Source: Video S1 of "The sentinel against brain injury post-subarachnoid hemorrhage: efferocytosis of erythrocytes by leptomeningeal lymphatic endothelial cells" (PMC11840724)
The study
The authors work on subarachnoid hemorrhage, in which blood escapes into the fluid-filled space around the brain. They ask how leptomeningeal lymphatic endothelial cells (LLECs), a cell population of the membranes lining that space, interact with erythrocytes, using a mouse model and primary cultures.

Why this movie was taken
It is the live-imaging part of the in vitro work. Primary LLECs from adult mouse leptomeninges, selected with LYVE-1 antibody and magnetic beads and used after 2-3 passages, were co-incubated with erythrocytes isolated from whole blood. Time-lapse imaging began after 6 h of co-incubation and lasted 3.5 h (6 to 9.5 h). It is a single greyscale transmitted-light view with no fluorescent marker, clock, scale bar or labels in the frames supplied. Frame interval and scale are not stated; many of the file's frames are repeats. No drug or gene manipulation is mentioned for this movie, and no control is shown alongside.

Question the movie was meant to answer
How do LLECs and erythrocytes behave towards each other over this period, and does their contact change?

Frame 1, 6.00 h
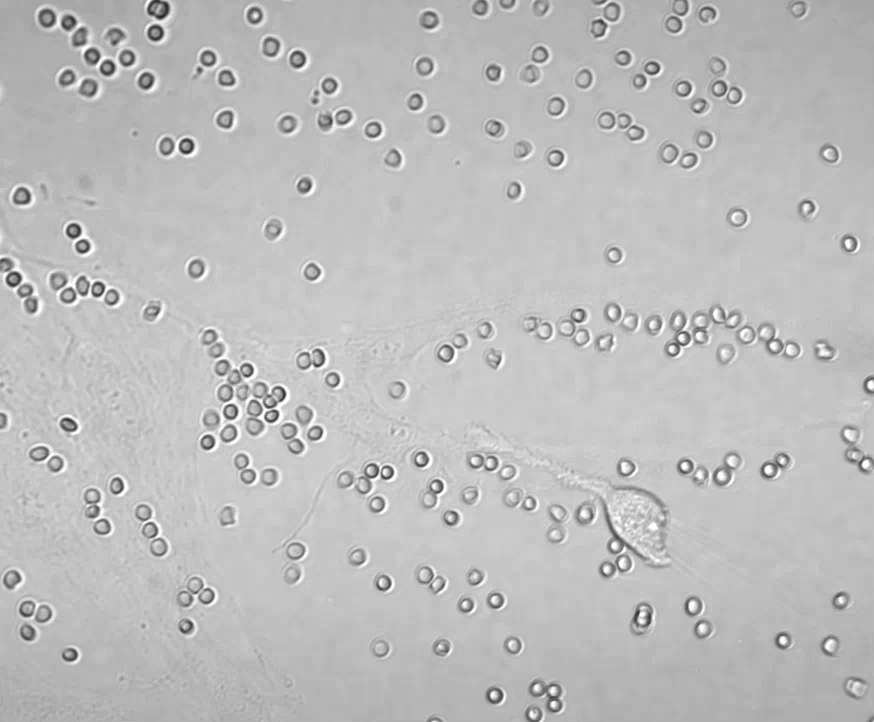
Two very different cell types share this dish. The LLECs are adherent, nucleated and able to crawl, extend processes and reshape their membrane. The erythrocytes have no nucleus or motility machinery, so they move only by being pushed, pulled or drifting. In other work, mouse LLECs and their zebrafish counterparts take up macromolecules from the fluid around the brain (PMC6989586, PMC5457137). The movie probes whether LLECs also handle whole red cells, such as those that flood the subarachnoid space after hemorrhage, by binding, gathering or engulfing them.

After 6 h together, the LLECs are at least partly well spread: a broad, thin sheet lies at the left, and a branched territory at the centre sends out long arms and one slender process, all so flat that they are barely visible. It holds two separate sets of nucleoli, so this "branched LLEC" is probably two abutting cells. Another cell is compact, thick and granular, with a tapering, ruffled process and fine fibres at its opposite end, probably a migrating or partly retracted LLEC.

Most erythrocytes are separate, intact discs; some are angular or crumpled and a few are already stacked on each other. Many lie on bare substrate. A dense group fills the pocket between the left-hand sheet, the branched LLEC's border and its slender process, apparently on bare substrate too, and a row follows the line of the upper arm. Adhesion at the cell edges, shelter or chance settling could each explain this, and no engulfment is evident. Whether the red cells move with the LLEC membrane will be the test.

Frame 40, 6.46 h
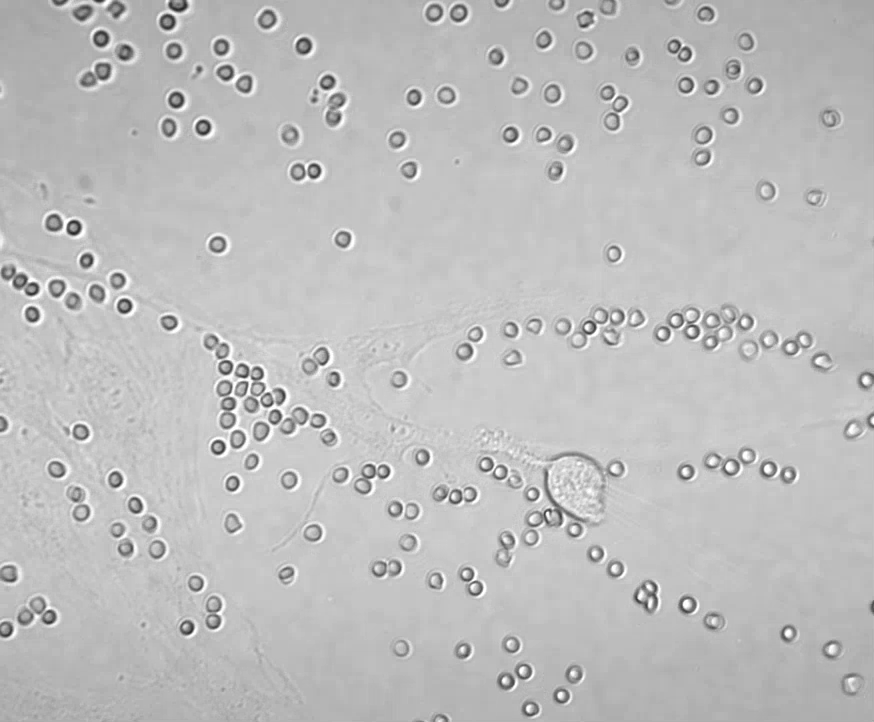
The compact LLEC is migrating toward the branched LLEC, its body advancing by about four erythrocyte diameters while the ruffled process ahead shortens. The tip of that process stays nearly in place and becomes more beaded, so the cell probably hauls itself up to an anchored front by actomyosin contraction. Fine fibres trail from the opposite side, as retraction fibres do when a rear detaches.

The moving body meets erythrocytes. At its lower flank a stacked pair tips onto its edge against the membrane by 6.32 h and stays together, as discs adhering face to face would. Another red cell there shifts along with the LLEC, suggesting adhesion or pushing, but one at the upper flank is touched and then left behind. No uptake is evident.

The group in the pocket beside the branched LLEC stays and packs slightly closer. One red cell also stays seated in a rounded recess of that LLEC's lower border. Weak binding or simple shelter could hold both, since some red cells on bare substrate also keep their position.

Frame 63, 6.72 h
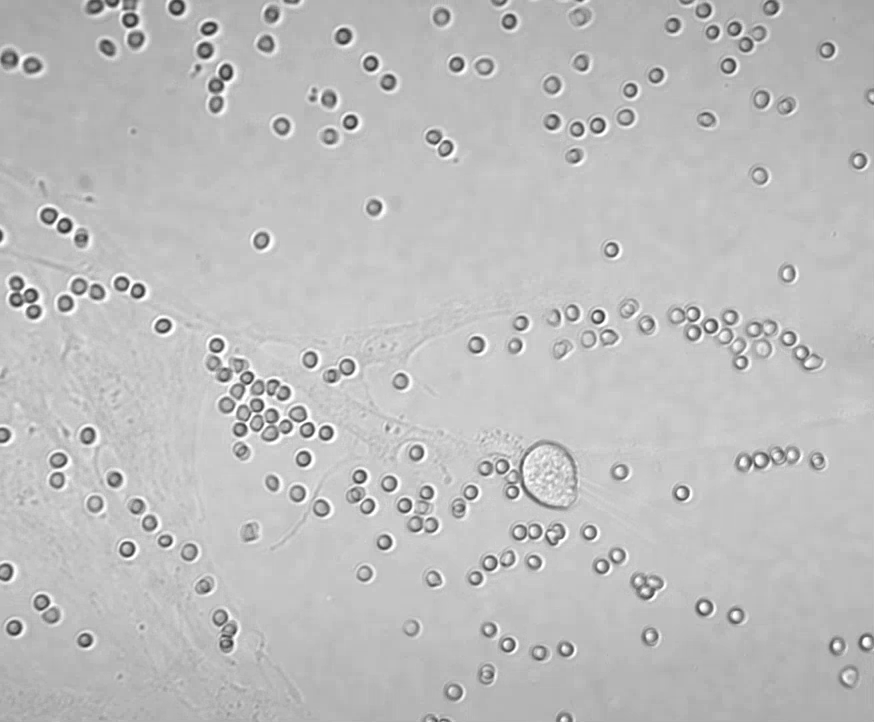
The compact LLEC finishes hauling itself up to its anchored front and rounds into a smooth oval. The body advances nearly two erythrocyte diameters, mostly before 6.6 h, while the beaded patch ahead stays put and the neck between them almost disappears. The pointed rear then draws in, leaving faint retraction fibres. Cortical actomyosin tension with little spreading would explain this; rounding before division or from stress is also possible.

Its red-cell contacts look passing. The stacked erythrocyte pair at the lower flank is left behind, still stacked, as the body moves off, so these red cells hold each other more firmly than the LLEC holds them. The body now presses against others ahead of it, with no visible uptake.

In the pocket beside the branched LLEC, the erythrocyte cluster persists although its members reshuffle, while many red cells in the cell-free area above drift further. That suggests loose retention by shelter, by the surrounding LLEC edges or by neighbouring red cells, since some erythrocytes on bare substrate also barely move.

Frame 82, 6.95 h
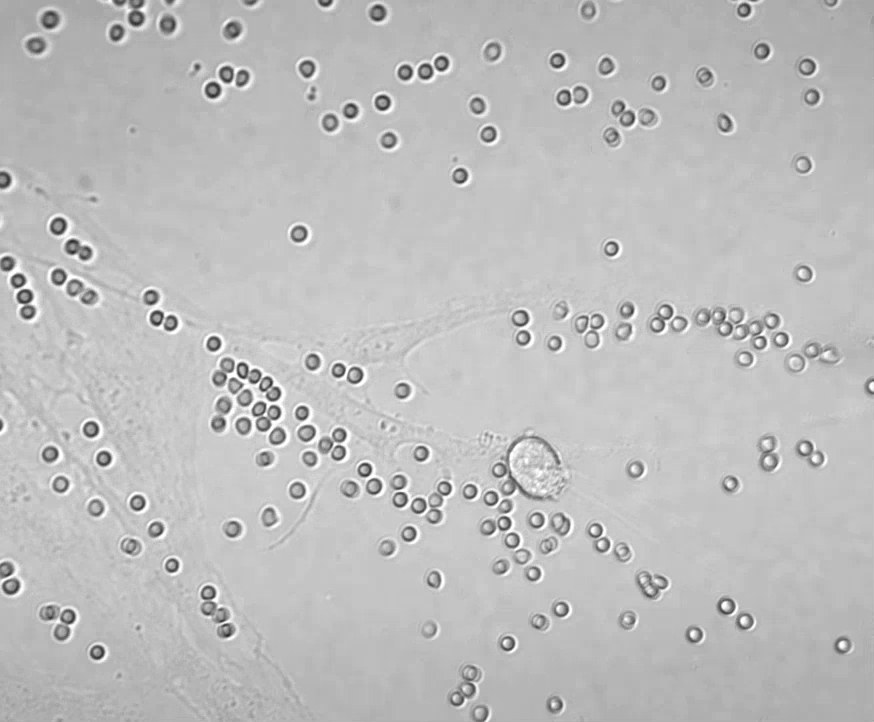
The compact LLEC creeps less than one erythrocyte diameter further toward the branched LLEC, so its migration has slowed now that it has reached its anchored front. The beaded patch ahead shrinks as the body closes over or absorbs it. By 6.95 h the body is slightly elongated and the formerly smooth rear is bumpy, probably from small blebs or ruffles driven by cortical contraction. Early re-spreading or injury could look similar.

Two or three erythrocytes stay crowded against its leading side, still as separate discs, with no sign of uptake.

The cluster in the pocket beside the branched LLEC loosens at its lower end, and erythrocytes now form a nearly continuous chain along that cell's lower border to the compact LLEC. The LLEC's arms barely change, so active gathering is unlikely. Red cells probably drift until weak adhesion, the cell's relief or neighbouring red cells slow them. Several beside the LLEC stay put while others over bare substrate drift two diameters or more, supporting local retention, but some there do not move, so the LLEC is not the only anchor.

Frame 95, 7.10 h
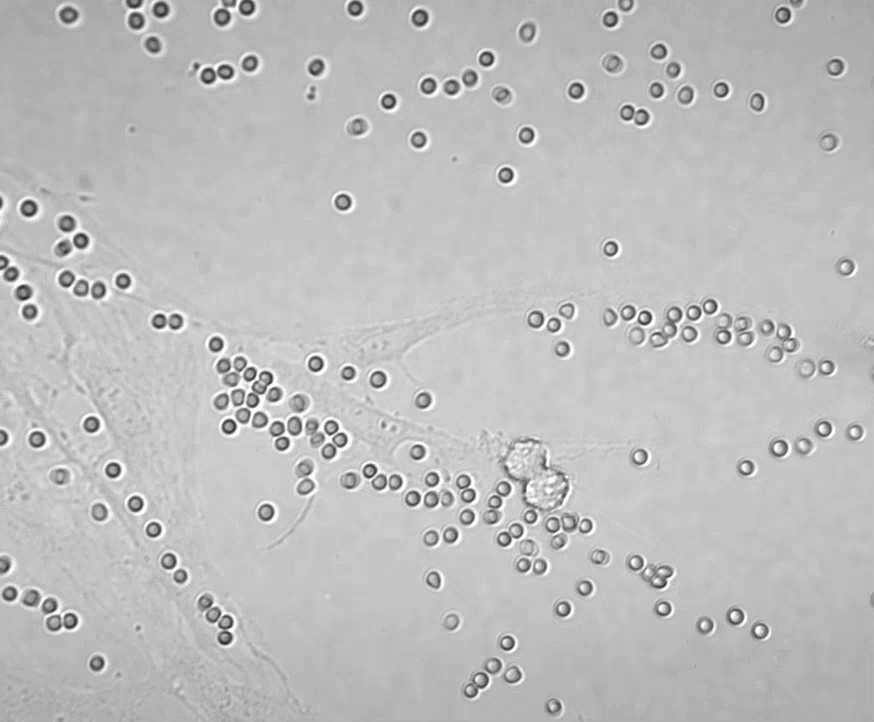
The compact LLEC divides. By 6.99 h it has lengthened and its surface is blebbing nearly all over. By 7.00 h a furrow cuts across its long axis, and by 7.05 h two similar lobes lie end to end, still touching at 7.10 h. An actomyosin ring probably pinches the middle while blebs at the poles relieve cortical pressure, as in other dividing animal cells. Apoptosis can also cause blebbing, but the single central furrow and matched daughters favour cytokinesis. Final separation cannot be judged.

The earlier rounding was therefore probably mitotic, and the approach to the "anchored front" at least partly retraction before division. Residual fibres and the beaded patch still mark the mother's former footprint.

Division shows that this LLEC remains viable and proliferative among erythrocytes, not that they stimulate it. Neighbouring red cells shift around the daughters but stay separate, apart from the pair that was already stacked, with no uptake evident. In the pocket beside the branched LLEC, the cluster rearranges yet persists while many red cells over the open area drift up to about three diameters, again supporting loose local retention.

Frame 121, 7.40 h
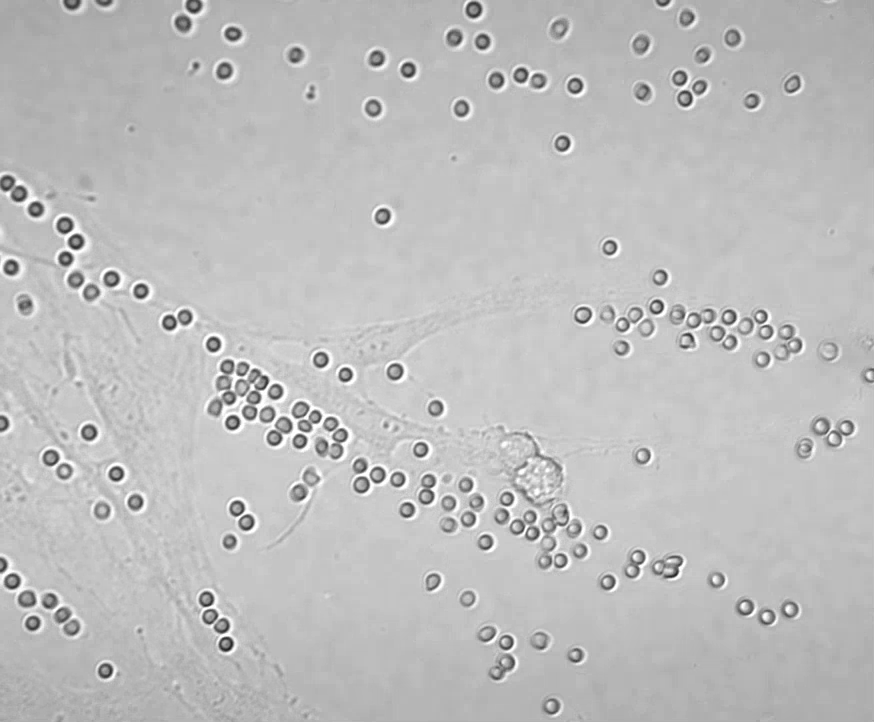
The two daughter cells leave mitosis out of step. The upper daughter, on the side of the branched LLEC, loses its tight round shape from about 7.20 h and by 7.25 h is flatter and fainter, settling over the beaded patch left by the mother. Clear, rounded blebs still swell from its outer side at 7.18 h and 7.32–7.37 h, so its cortex has not fully calmed while it begins to attach. The lower daughter stays thick, granular and knobbly through 7.40 h. Renewed adhesion and falling cortical tension probably allow the upper cell to flatten, perhaps helped by the mother's old attachments there. Its survival through this step further favours division over apoptosis. The daughters still touch, so abscission cannot be judged.

Erythrocytes gather just below the lower daughter, where one pair stays stacked, but none is seen entering it. The cluster in the pocket beside the branched LLEC persists as its members reshuffle, and by 7.40 h red cells form a looser file along the border leading up to it. Several over open substrate drift two to nearly four diameters meanwhile, which again fits weak retention near LLEC edges, without evidence of active capture.

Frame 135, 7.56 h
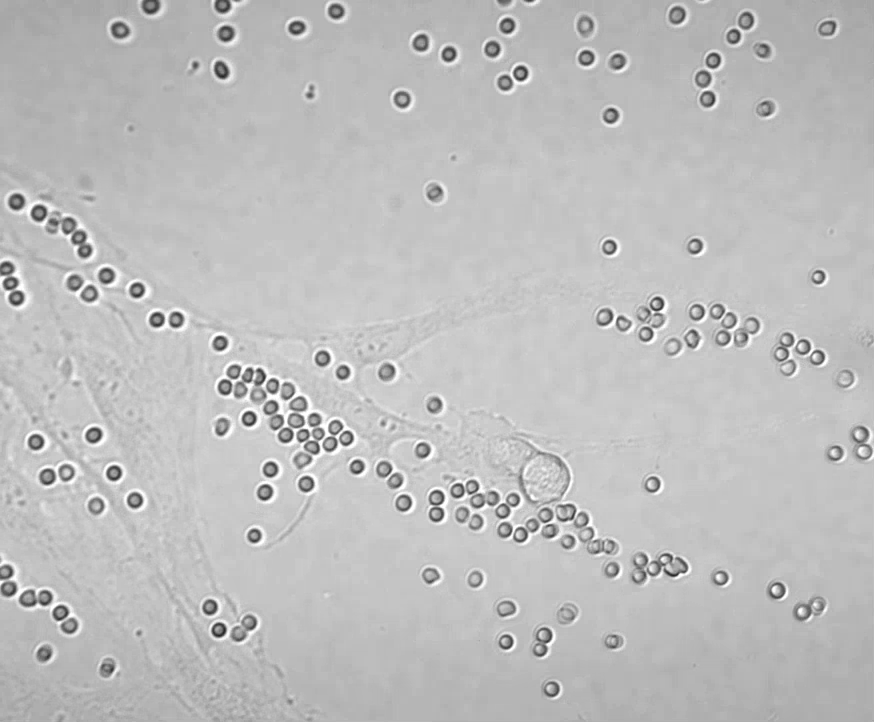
The two daughters move further apart in state as the upper one re-spreads. At about 7.44 h two clear, rounded bulges, the larger about as wide as an erythrocyte, stand on its body and are gone by 7.48 h. They lack a red cell's dark rim and no red cell was seen entering, so they are probably last blebs or vacuoles, not engulfed cells. A small ruffle rises at its free edge by the same time, and from 7.50 h a thin, irregular lamella fans out around its flattened body, probably driven by actin polymerisation and new substrate adhesion. The lower daughter stays thick, but its knobbly surface becomes a smooth, rounded outline by 7.50–7.56 h. Blebbing has probably ended as the cortex reattaches to the membrane. Delayed spreading is likely, although swelling from injury could look similar. The daughters remain in contact, so abscission still cannot be judged.

Erythrocytes crowd more tightly beneath the lower daughter and along the branched LLEC's lower border, with none seen entering. The main cluster reshuffles but persists. A lone red cell over open substrate drifts about three diameters while several over the LLEC barely move, which again fits local retention. Another on apparently bare substrate also stays put, so specific binding remains unproven.

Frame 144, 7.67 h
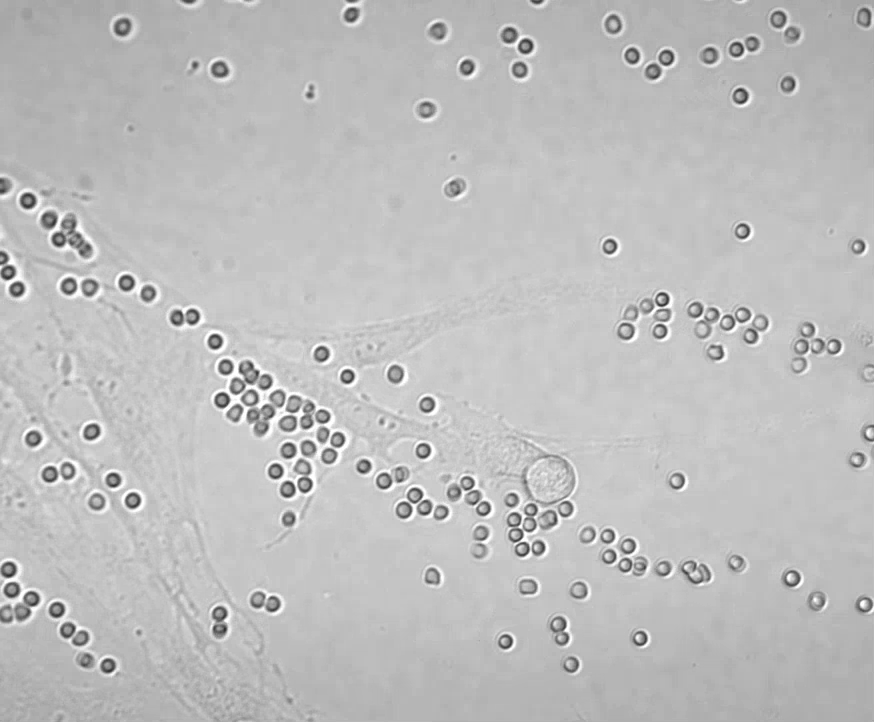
The upper daughter keeps re-spreading while its sister stays round, so their exits from mitosis diverge further. The upper cell's lamella advances toward the branched LLEC by nearly two erythrocyte diameters and its central body grows fainter and flatter, as expected if actin-driven protrusion and new adhesions pull the cell down onto the substrate. The lower daughter becomes a near-perfect, granular sphere with no lamella. Delayed spreading remains possible, but its prolonged rounding makes poor adhesion or injury harder to dismiss. The sisters still touch.

The erythrocyte chain beneath them breaks into separate groups, one packed against the round daughter, which suggests reversible contacts. Red cells slide along the branched LLEC's border, and one drifts onto its slender process, which does not visibly reach for it. Several red cells on the left-hand LLEC sheet barely move, while others over open substrate drift one to over two diameters, though a few there also stay put. Passive transport with weak local retention still fits, and no uptake is evident.

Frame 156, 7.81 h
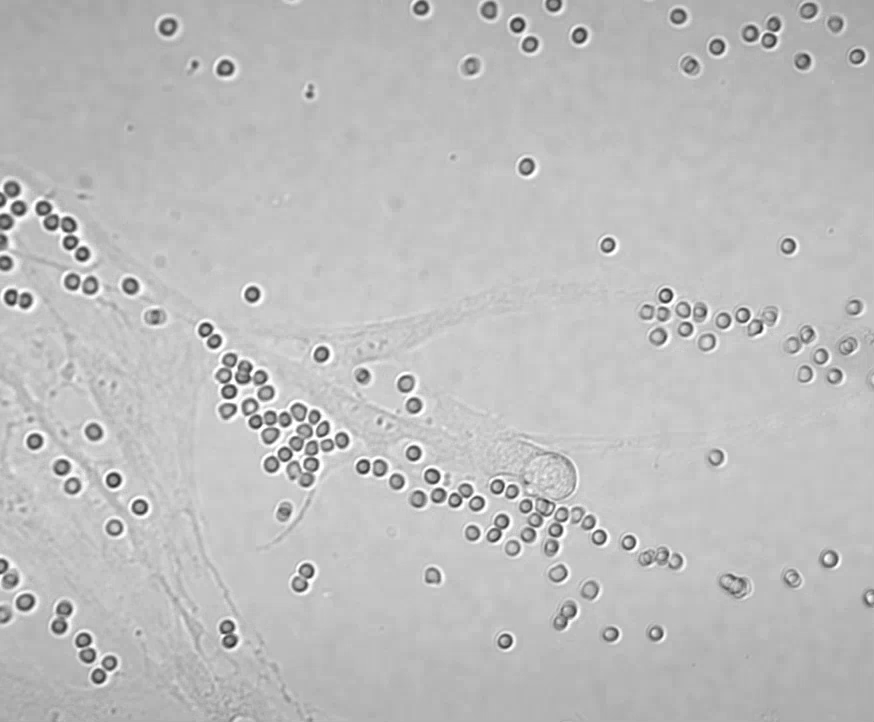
The upper daughter appears to pause in its outward spread. Its lamella still covers the substrate toward the branched LLEC but gains no clear ground, perhaps because protrusion is balanced by retraction or blocked by its neighbour. The lower daughter stays thick and granular, but by 7.81 h it is no longer a near-perfect sphere and looks slightly oblong and flattened against its sister. That could be early cortical relaxation, though it has no lamella, so poor adhesion or injury remains possible.

The broken erythrocyte chain beneath the daughters refills into a nearly continuous file, supporting reversible contact. In the pocket beside the branched LLEC, the cluster's lower tail draws up and its members regroup into two packed patches, while the cell's arms barely move. Many free red cells drift the same way, away from the left-hand LLEC sheet, one by about four diameters, which suggests fluid flow. Several over that sheet barely move, but so do a few on bare substrate. Weak retention or shelter remains the best reading, with no uptake evident.

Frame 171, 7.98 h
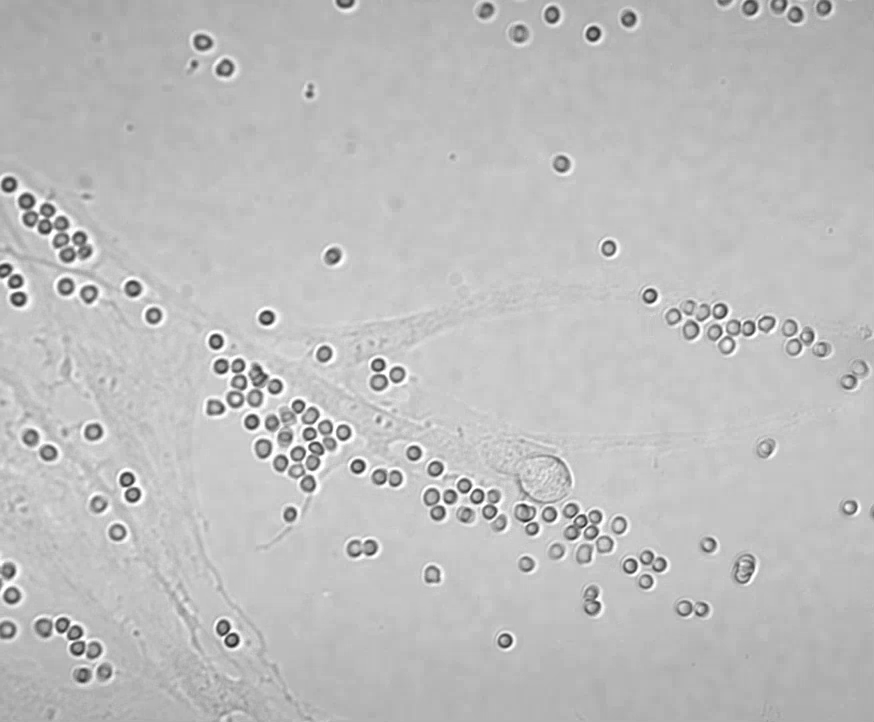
Red cells keep exchanging between LLEC surfaces and the surrounding fluid, so these contacts are reversible. At the border between the left-hand LLEC sheet and the branched LLEC, two erythrocytes sit together until 7.93 h. By 7.96 h one has apparently come away over open substrate, while its partner stays. Upstream, scattered red cells pack into a tight group along the sheet's edge, and three over the branched LLEC draw together although its arms hardly move. Drift probably delivers the cells, with weak adhesion and contact between erythrocytes delaying their departure. The one on the slender process remains there, while a free pair drifts about three diameters; a few on bare substrate still stay fixed, so specific binding is unproven.

The upper daughter remains spread without clear new advance. The lower daughter is rounded again and has no lamella, so its slight flattening at 7.81 h was not sustained relaxation; delayed spreading, poor adhesion or injury all remain possible. No uptake is evident.

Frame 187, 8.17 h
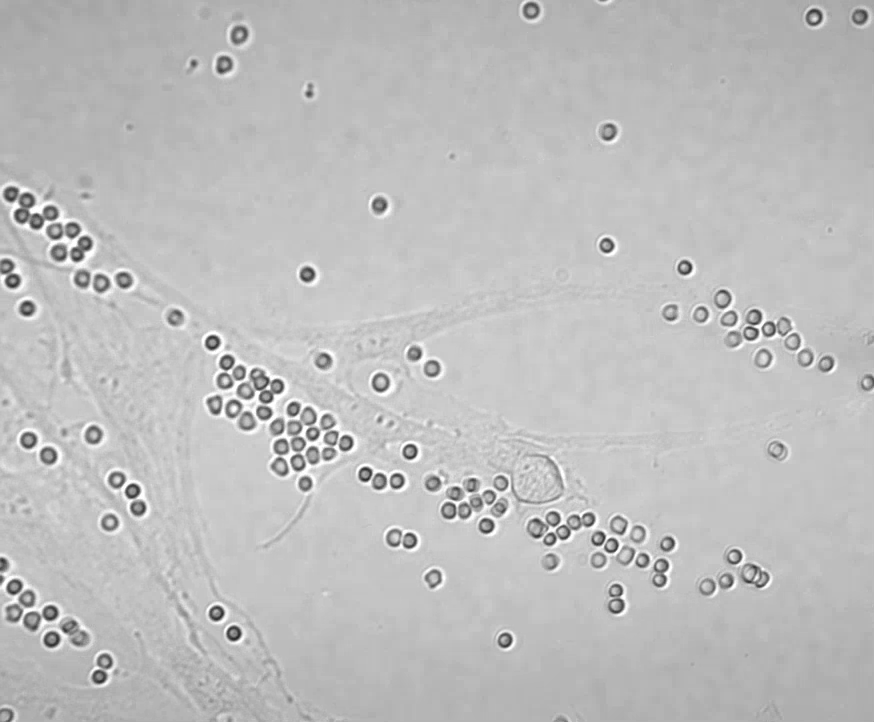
The lower daughter appears to begin its delayed exit from rounding. It is still nearly spherical at 8.08 h, but from 8.11 h its outline becomes angular, and by 8.17 h it has flattened sides and fine, irregular membrane projections on the side away from the branched LLEC. One thin process also reaches down from its base beside the stacked erythrocyte pair at 8.11 h, then fades without drawing either cell in. Local adhesion and actin-driven protrusion are probably now pulling on a softer cortex. This favours late re-spreading over injury, although it has no broad lamella yet. The upper daughter stays flat beside it, and abscission still cannot be judged.

The red cell on the branched LLEC's slender process is gone by 8.11 h, so that contact was temporary; whether it joined the nearby cluster or lifted away is unclear. Of the trio over the branched LLEC, two separate and drift about two diameters while the third stays put. The main cluster packs more tightly without the LLEC's arms visibly gathering it. Free red cells drift three to four diameters, yet two over bare substrate hardly move. Weak, reversible retention still fits, with no uptake evident.

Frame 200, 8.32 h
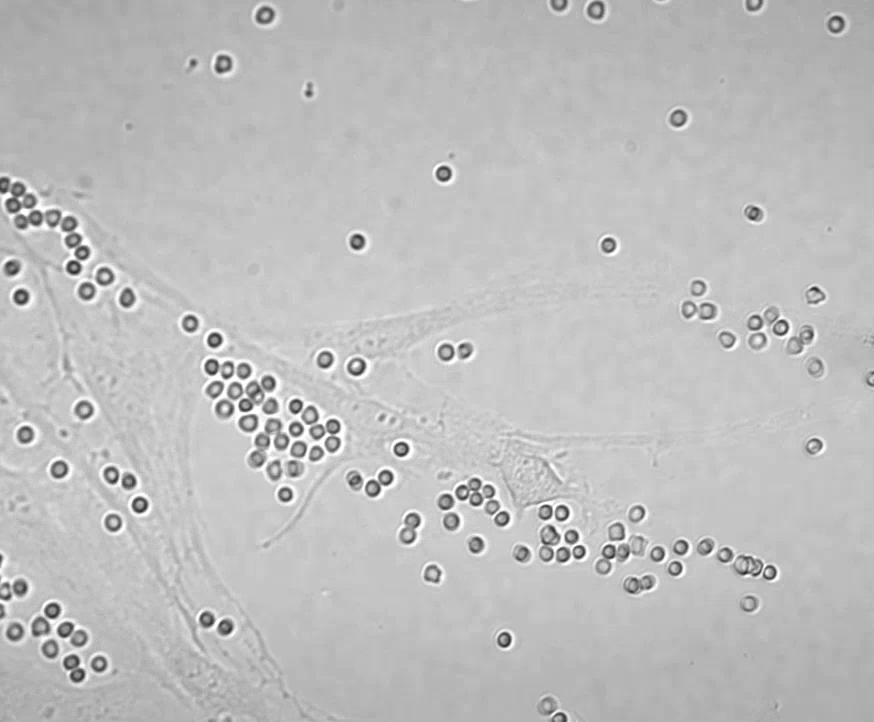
The lower daughter finally re-spreads, about an hour after its sister. It remains thick and angular at 8.22 h, then between 8.24 and 8.28 h its sharp rounded rim fades and it becomes a flat, granular polygon. Its slightly concave sides by 8.32 h probably reflect contractile actin arcs pulled between new adhesion points. This makes delayed spreading much the best explanation for its long rounding and argues against lethal injury; both sisters now lie flat among the erythrocytes, although abscission remains unclear.

The erythrocyte clusters persist while exchanging positions. Along the left-hand LLEC sheet's edge, a packed group stretches into a file, and below the daughters a chain extends outward beyond them. Free red cells drift about three to four diameters, but one over the branched LLEC moves roughly one and a half the opposite way, toward another. Local flow or LLEC membrane movement could explain that; the cell's arms barely change. Some red cells on bare substrate stay fixed, and no uptake is evident.

